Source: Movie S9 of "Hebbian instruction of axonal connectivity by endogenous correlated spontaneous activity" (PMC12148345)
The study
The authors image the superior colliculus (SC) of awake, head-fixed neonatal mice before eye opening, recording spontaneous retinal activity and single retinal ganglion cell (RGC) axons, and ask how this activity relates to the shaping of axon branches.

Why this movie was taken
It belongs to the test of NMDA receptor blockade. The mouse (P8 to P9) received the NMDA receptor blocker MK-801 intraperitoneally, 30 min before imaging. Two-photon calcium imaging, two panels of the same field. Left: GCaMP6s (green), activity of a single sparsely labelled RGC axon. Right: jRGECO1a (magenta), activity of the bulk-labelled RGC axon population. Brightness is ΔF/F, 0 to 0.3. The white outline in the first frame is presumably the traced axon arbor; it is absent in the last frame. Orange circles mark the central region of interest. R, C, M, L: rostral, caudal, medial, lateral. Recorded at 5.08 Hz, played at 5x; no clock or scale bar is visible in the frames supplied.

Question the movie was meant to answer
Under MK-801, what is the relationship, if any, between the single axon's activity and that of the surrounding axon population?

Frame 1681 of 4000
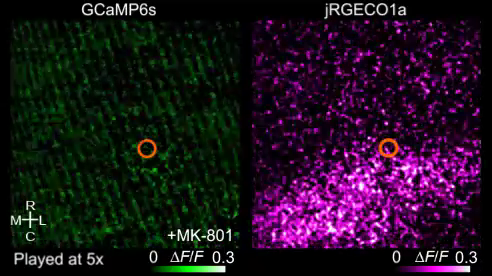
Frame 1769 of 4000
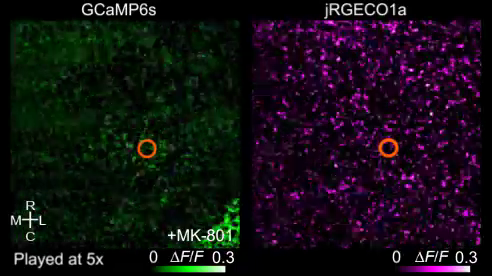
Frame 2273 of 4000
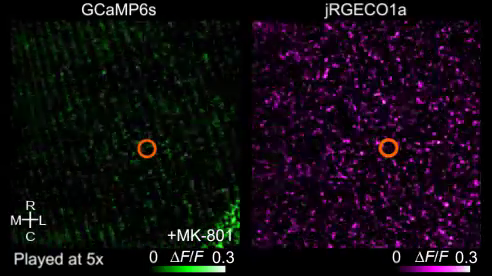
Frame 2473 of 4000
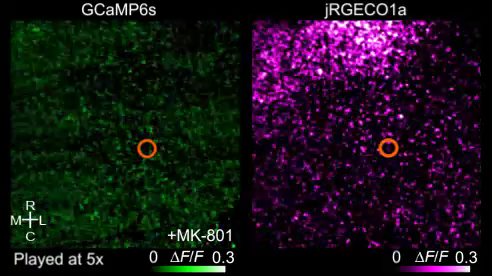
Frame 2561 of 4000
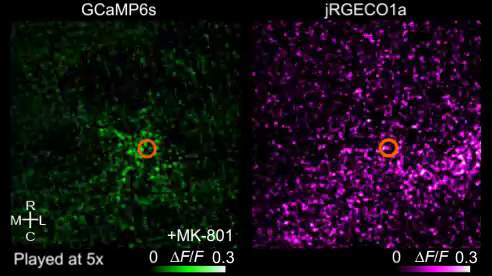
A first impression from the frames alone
Branches of one axon fall out of step with their local neighbours, and the mismatched side reverses with wave direction. The caudal-origin wave lies over about 60% of the arbor at frame 1681 while GCaMP6s is still at rest. In the rostral-origin wave the band lies over the rostral and medial side at frame 2510, again without a response. By frames 1711, 2561 and 3849 the whole arbor is lit. My notes measured rostral branches lagging their neighbours by about 6 to 8 s in rostral-origin waves (2561, 3249) but under 1 s in the caudal-origin wave, with caudal branches showing the reverse. A fixed indicator delay cannot reverse sides. From established knowledge, spikes from one soma invade the whole arbor, so each branch meets a different local correlation. Inference: a branch gets a directional, position-dependent error signal that could guide addition or removal, and under MK-801 this presynaptic signal is intact while the postsynaptic detector is blocked.

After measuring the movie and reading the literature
One axon flashes whole while waves sweep past
In one drug-treated axon the branches lit up together in all four waves that fired it while neighbouring activity swept slowly across, so branches on the side the wave reached first fired late relative to neighbours, and that side swapped in the single wave from the opposite direction.

What could not be tested comes first. The movie has no branch gain or loss, so whether branches use timing as an error signal is unknown. It shows one axon, and only one of its four firing waves came from the caudal side.

Before eye opening, retinal waves are relayed to the superior colliculus. The note claims that branches of one axon fall out of step with their neighbours and that the mismatched side swaps with wave direction.

The pattern is there. In 4 of 4 waves the neighbours' activity crosses the arbor as a front at 1.7 to 3.5 s per 100 um, while the axon's branches rise with no clear spatial order. A simulation with the measured noise would have detected a full sequence. Rostral branches lag by 0.3 s in the caudal-origin wave and 2.6 to 3.7 s in the three rostral-origin waves; caudal branches lag 1.9 s and 0.0 to 0.7 s. Lag maps are opposed in 3 of 3 opposite pairs. An undrugged axon in S2 repeats the reversal (r -0.83 between two waves of differing direction), so MK-801 is not needed.

Several measurements speak against a perfectly simultaneous axon. One S9 wave has a small backward slope under some settings. In S2 only 1 of 3 usable waves is flat; one is slightly backward and one moves forward at a third of the population slope. The single S6 firing is slightly backward. S5 core slopes are forward in 3 of 4 waves, where leakage is likely. In S9 and S6, and in all three usable S2 waves, the axon's slope stays far below that of its neighbours.

Corrections: each recorded frame appears to be stored twice, so the reported 6 to 8 s is about twofold too long, and coverage at frame 1681 is 15 to 44%, not 60%. Branches do not fall out of step with one another; the neighbourhood moves past them. Raw trailing lags stay mostly positive, and calling trailing branches early depends on subtracting a central lag whose cause is inferred.

The best account is geometry: one soma fires, its spikes fill the arbor (established knowledge), and a slow wave recruits other axons in order. Reversal follows.

The nearest paper is the source. It states and maps non-uniform correlation within one arbor, links it to branch fate and shows that MK-801 breaks the link; Fig. 3 treats wave patterns by pooled maps. Order-dependent branch direction through NMDA receptors is published for tadpoles. What remains is a per-wave signed lag that pooled correlation hides: sound, mostly expected, function untested.

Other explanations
1. Fixed indicator delay alone (under 0.03). It cannot reverse a gradient, which reversed in S9 and S2. It can account for the central lag.
2. Branches activate in sequence with their neighbours (about 0.05). Against: S9 slopes include 0 in 4 of 4 waves at the main tile size and the simulation would have detected a full sequence. For a partial version: S2 wave 3730 at about one third of the population slope (0.49 vs 1.48), and S5 core in 3 of 4 waves.
3. Red-to-green leakage or display artefact (about 0.04). It would make green follow red, opposite to the result in S9. Some is likely in S5, and W3 outside-arbor r 0.23 allows a little in S9.
4. A directional error signal decoded by branches (about 0.08, a mechanism on top of the geometry). Nothing here tests it. The paper's predictor is pooled zero-lag correlation.
5. An effect of MK-801: not supported, the reversal is also in undrugged S2, but with one animal per condition no comparison of size is possible.

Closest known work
Nearest: PMC12148345 (source, opened). Same: one axon against its neighbours, non-uniform correlation across the arbor, link to branch fate, loss of the link under MK-801. Differs: pooled zero-lag correlation. What is left as new: a per-wave signed lag on one arbor and its reversal with wave direction, which follows from geometry.
PMC7262552 (Hiramoto and Cline 2020, opened in passages). Same: input order and NMDARs set the direction of retinal branch dynamics; the authors suggest directional mammalian waves may act alike. Differs: tadpole, evoked two-eye stimulation, order over tens of milliseconds.
PMC10101647 (Kutsarova 2023, opened in passages). Same: out-of-step firing raises branch dynamics, in-step firing stabilises. Differs: imposed on a whole axon.
Abstract openings only, not opened: PMC2790088 (burst-timing model) and PMC2782179 (retinocollicular growth model with STDP).

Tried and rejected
Reader's 6-8 s lags: about twofold too long by the timebase. 60% coverage at frame 1681: 15-44%. Full sequential activation of the axon in S9: rejected with simulation; a partial sequence remains possible in S2 wave 3730 and S5. My earlier wording that S2 waves all had slopes including 0 did not survive the rerun: 1 of 3 does at the main tile size. S2 wave 360: no clear axon peak, front R2 0.39, not used; S2 wave 2740: front R2 0.61, 10 tiles, slope 0.66 [-0.07,1.17], unstable with larger tiles. S5 set aside for leakage. Larger central lag under MK-801 (1.1-1.6 vs 0.6-0.9 s): one animal each, not pursued. Not possible here: indicator swap, branch fate by wave direction, raw 5.08 Hz data.

